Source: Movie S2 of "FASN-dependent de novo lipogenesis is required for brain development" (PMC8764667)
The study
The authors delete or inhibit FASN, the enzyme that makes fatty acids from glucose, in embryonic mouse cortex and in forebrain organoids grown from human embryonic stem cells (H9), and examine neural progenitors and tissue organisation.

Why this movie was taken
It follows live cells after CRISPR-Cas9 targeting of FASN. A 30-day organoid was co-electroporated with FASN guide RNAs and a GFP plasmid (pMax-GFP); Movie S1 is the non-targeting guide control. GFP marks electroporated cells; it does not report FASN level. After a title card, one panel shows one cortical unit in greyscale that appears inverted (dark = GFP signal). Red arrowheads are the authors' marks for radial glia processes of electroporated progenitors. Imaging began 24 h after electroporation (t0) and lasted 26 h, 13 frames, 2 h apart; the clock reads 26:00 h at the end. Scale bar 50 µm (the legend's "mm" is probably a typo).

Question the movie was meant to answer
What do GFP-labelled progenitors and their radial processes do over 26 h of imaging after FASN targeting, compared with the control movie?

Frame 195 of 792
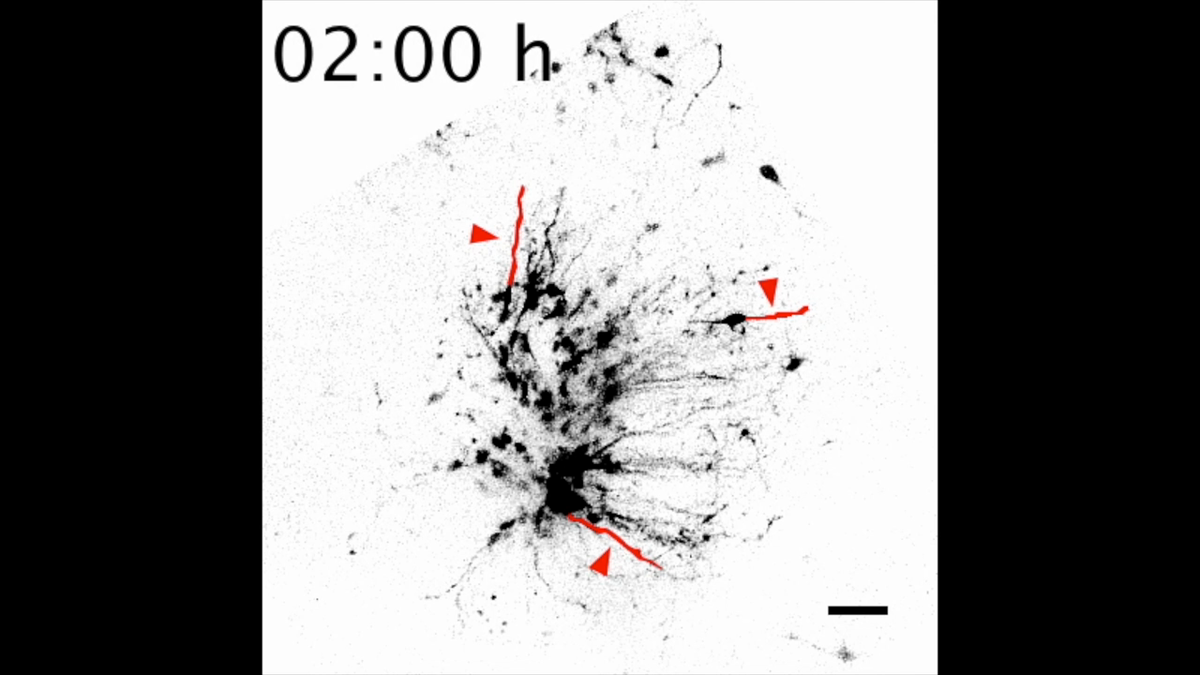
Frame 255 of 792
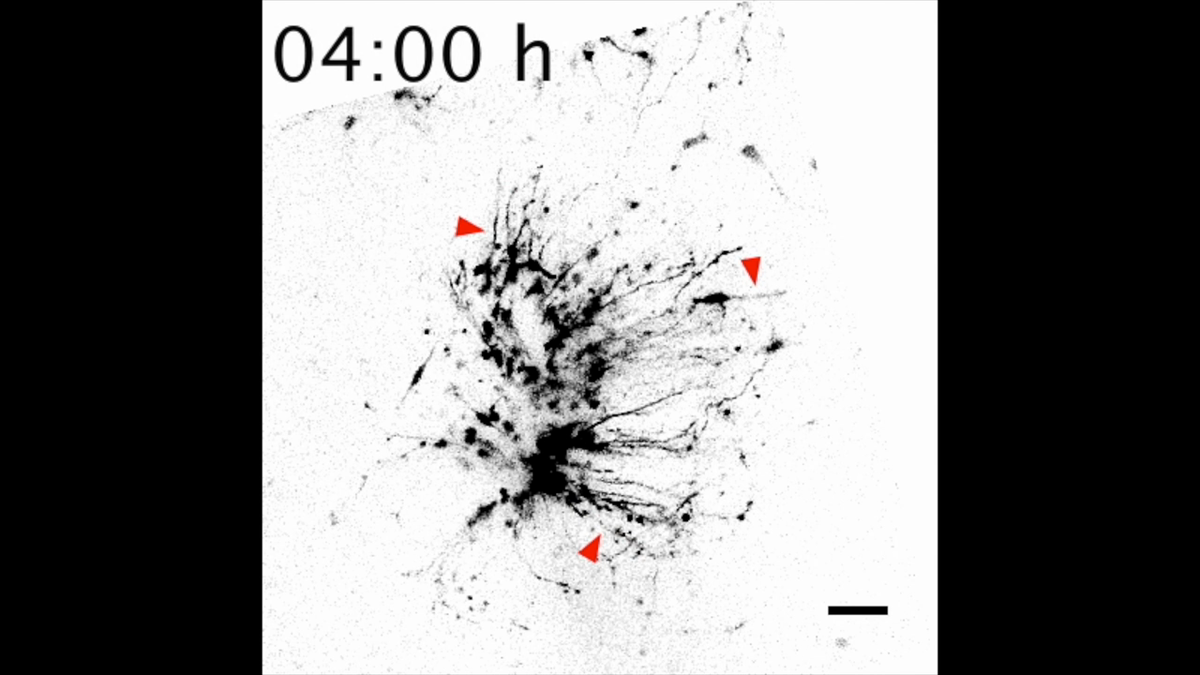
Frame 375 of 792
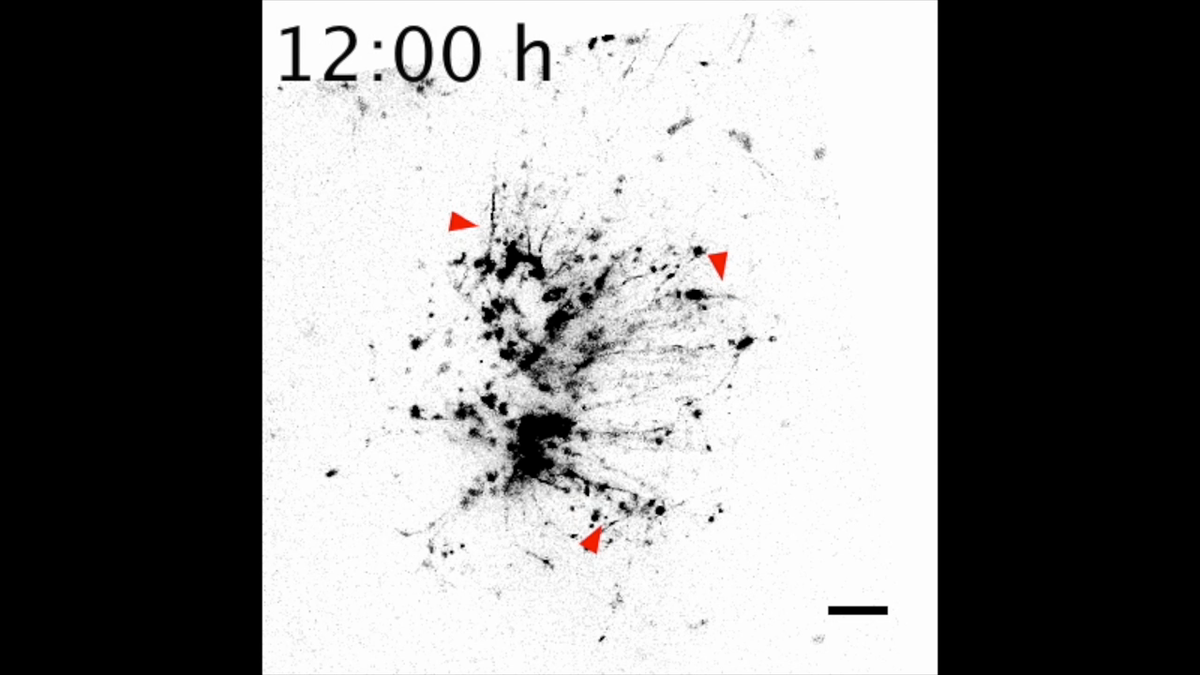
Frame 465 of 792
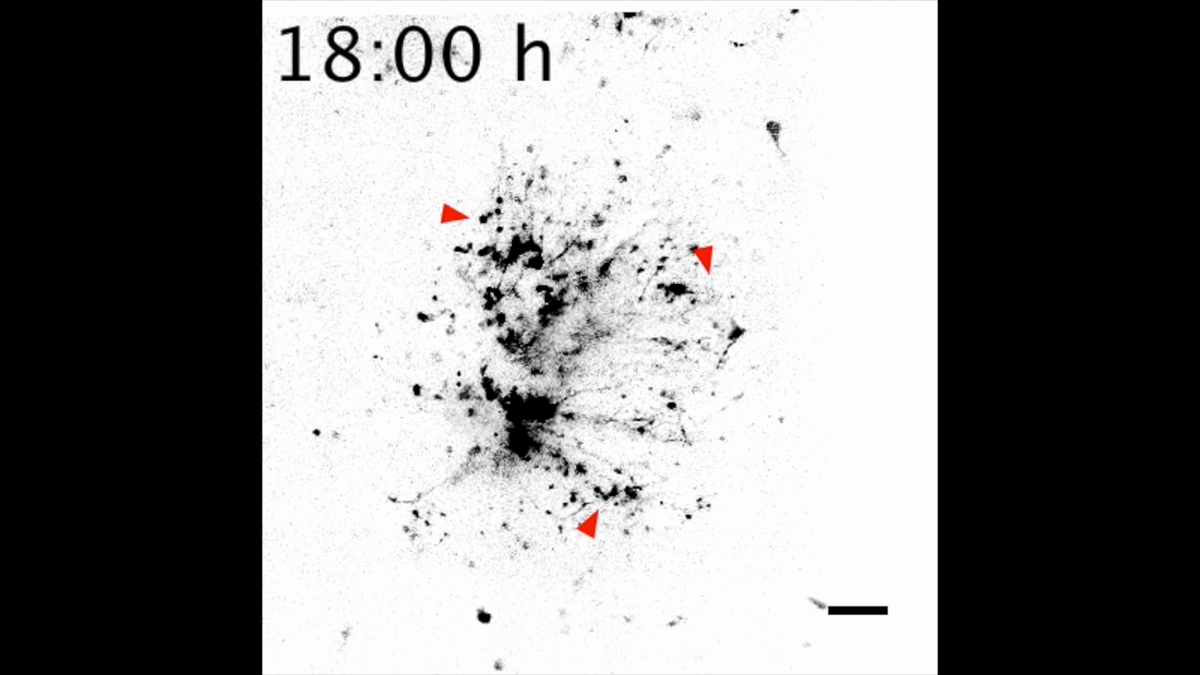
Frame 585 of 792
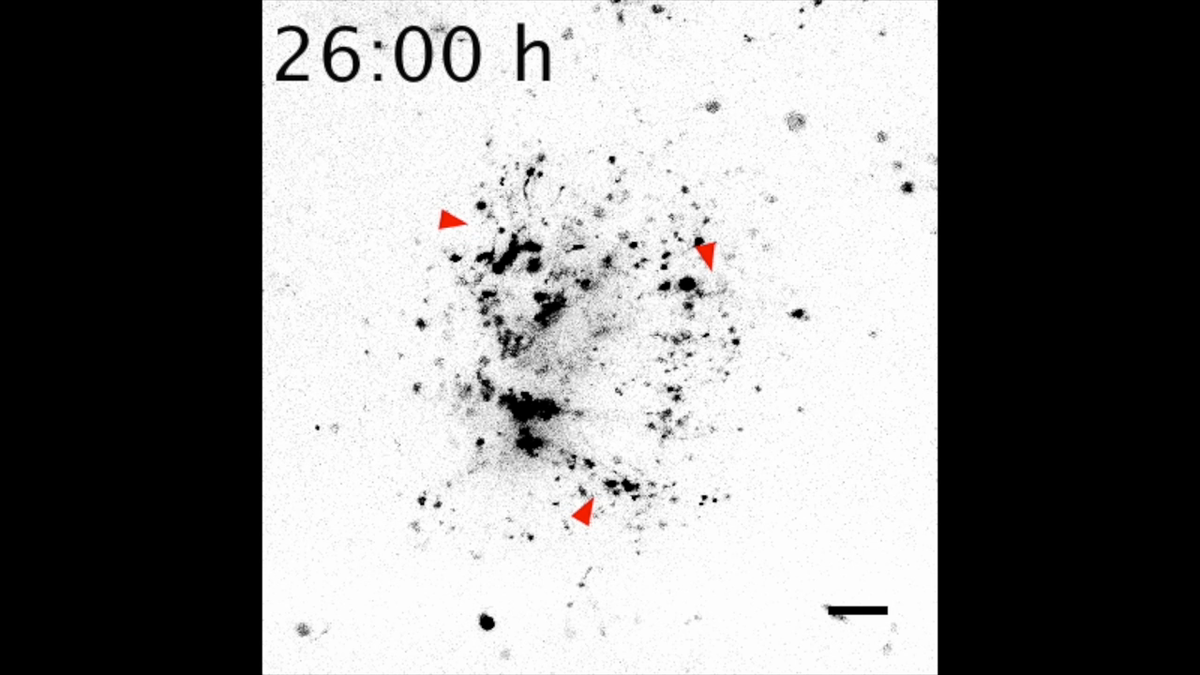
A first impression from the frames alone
A cell loses its long inward process, becomes a bulkier angular body, then moves outward. Seen: at 06:00-10:00 a long beaded fibre runs inward from a small body. By 12:00 the fibre has broken up and the body is larger and angular. Between 18:00 and 22:00 a body of similar character lies farther outward. Inference: this order resembles detachment followed by somal translocation or migration, so this cell may be delaminating rather than degenerating. It would be an opposite outcome to the rounded bipolar cell nearby. The earlier notes treat the fibre breakup and the later movement separately.

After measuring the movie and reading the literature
A cell moves off, leaving its fibre behind
In one FASN-targeted human brain organoid, a single labelled cell moved about 45 micrometres outward in 4 hours while part of a long fibre that had ended on it stayed where it was.

This is one cell in one movie. Its identity, viability, fibre ownership and dependence on FASN could not be tested: there is no nuclear, membrane or fate label, images are two hours apart, and the control is too crowded to compare.

Within those limits, the movement is real. The cell lies at the outer fibre tips with a long beaded fibre that ends on it, bends inward and appears to meet a bundle leading to the unit's core. Relative to neighbouring tips it moves 5 µm or less per step until 18 h, then 21.8 and 24.4 µm, 46 µm in all, and nearly stops. Other registrations give 43 and 50 µm. No similar-sized body is near enough to confuse the track. It is 1 of 12 matched bodies to move over 10 µm at 18-20 h, and the largest of five among 18 at 20-22 h. Earlier stillness is less secure: other references give a slow inward or sideways drift of 20-28 µm over 4-18 h.

The first reader's order was wrong. The fibre dimmed at 12-16 h, but its part next to the soma was complete at 18 h. At 20 h, with the soma 22 µm away, that stretch was still in place. It scored above all 15 comparison placements inside the unit and all 9 outside at both times. From 22 h it could no longer be told from surrounding beads. So the departure came while the stump was still present. 'Bulkier' is weak, since the body was nearly as large at 2 h.

The best reading is a living cell that migrated outward and left part of its process behind (inference, about 60%). It moved close to the local outward direction and carried short processes on opposite sides afterwards. Against this, its apparent area fell about 40%, and it moved 22-41 degrees off its fibre's line. A dying, displaced cell and a fibre from another cell remain the main rivals. Delamination is not shown: the cell was already at the outer edge at the start.

No second case was recognised in S2 or the one control movie opened; S3 and S4 were unavailable. The paper reports and counts collapsing processes; the passages and figures examined do not describe this departure. The nearest opened paper shows chick neurons shedding an apical tip and withdrawing the rest. What remains new is a longer stretch apparently left behind, once. Ten-minute membrane and nuclear imaging under both guides would decide it.

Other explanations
1. A dying cell displaced or extruded, its process breaking like its neighbours' (about 18%). For: widespread beading, rounding and shrinking here; lower apparent area; four other bodies moved 10.9-17.2 µm at 20-22 h. Against: only this body moved over 10 µm at 18-20 h; new bipolar extensions at 22-24 h.

2. The fibre belongs to another cell and only touched this one (about 12%). For: projection, bend, motion off the fibre axis. Against: it ends on the soma at every image from 4 to 18 h.

3. Identity swap (about 5%). Against: intermediate position at 20 h and no similar-sized body nearby.

4. Mitotic somal translocation of basal radial glia (about 5%). For: fast outward jump. Against: spread over two intervals, no daughter pair seen by 26 h. Division cannot be tested without a nuclear label.

5. Drift, splice or registration artefact (<1%).

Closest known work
Nearest opened: PMC5653239 (passages). In chick neural tube, delaminating neurons abscise an apical particle and withdraw the rest of the process. Same: a cell parts from its process end. Differs: only a small tip is shed there. What is left as new here: a stretch of process close to the soma appears to stay, in 1 cell of a human organoid.

PMC8764667 (source, passages opened): same movie; process collapse; no soma departure.

PMC7892903 (review, passages opened): differentiating cells retract apical processes and depart; Cdh2 loss causes abnormal rapid delamination. Differs: retraction, not abandonment.

PMC11098750 (passages opened): human organoids; somal translocation and migrating neurons imaged live. No abandoned process in the passages read.

PMC5290330 (passages opened): human RG fibres thin to varicosities at mitosis; neuroepithelial cells retract theirs. Bears on the dimming at 12-16 h; no division seen here.

Search listing only, not opened: PMC4231986, PMC6592889, PMC4124588, PMC7025593.

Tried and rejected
Drift or splicing: rejected.

Identity swap: unlikely.

Fibre gone before movement: rejected.

Gradual stump decay after 20 h: my earlier reading from a check (52%, then 25%) is withdrawn as a measured curve. Its own control path rose to 29% at 22 h and 26% at 26 h, and a check shows the stump is not separable from unit background from 22 h.

Second case in the right half of S2: none recognised by eye. Two upper-right cells lose processes and round up while drifting, with no stump seen.

Control frequency: automatic links in S1 unusable (many 15-45 µm 'moves', median residuals 3.5-11.3 µm); by eye no abandoned fibre.

A check returned no output; rerun with fewer placements as a check.

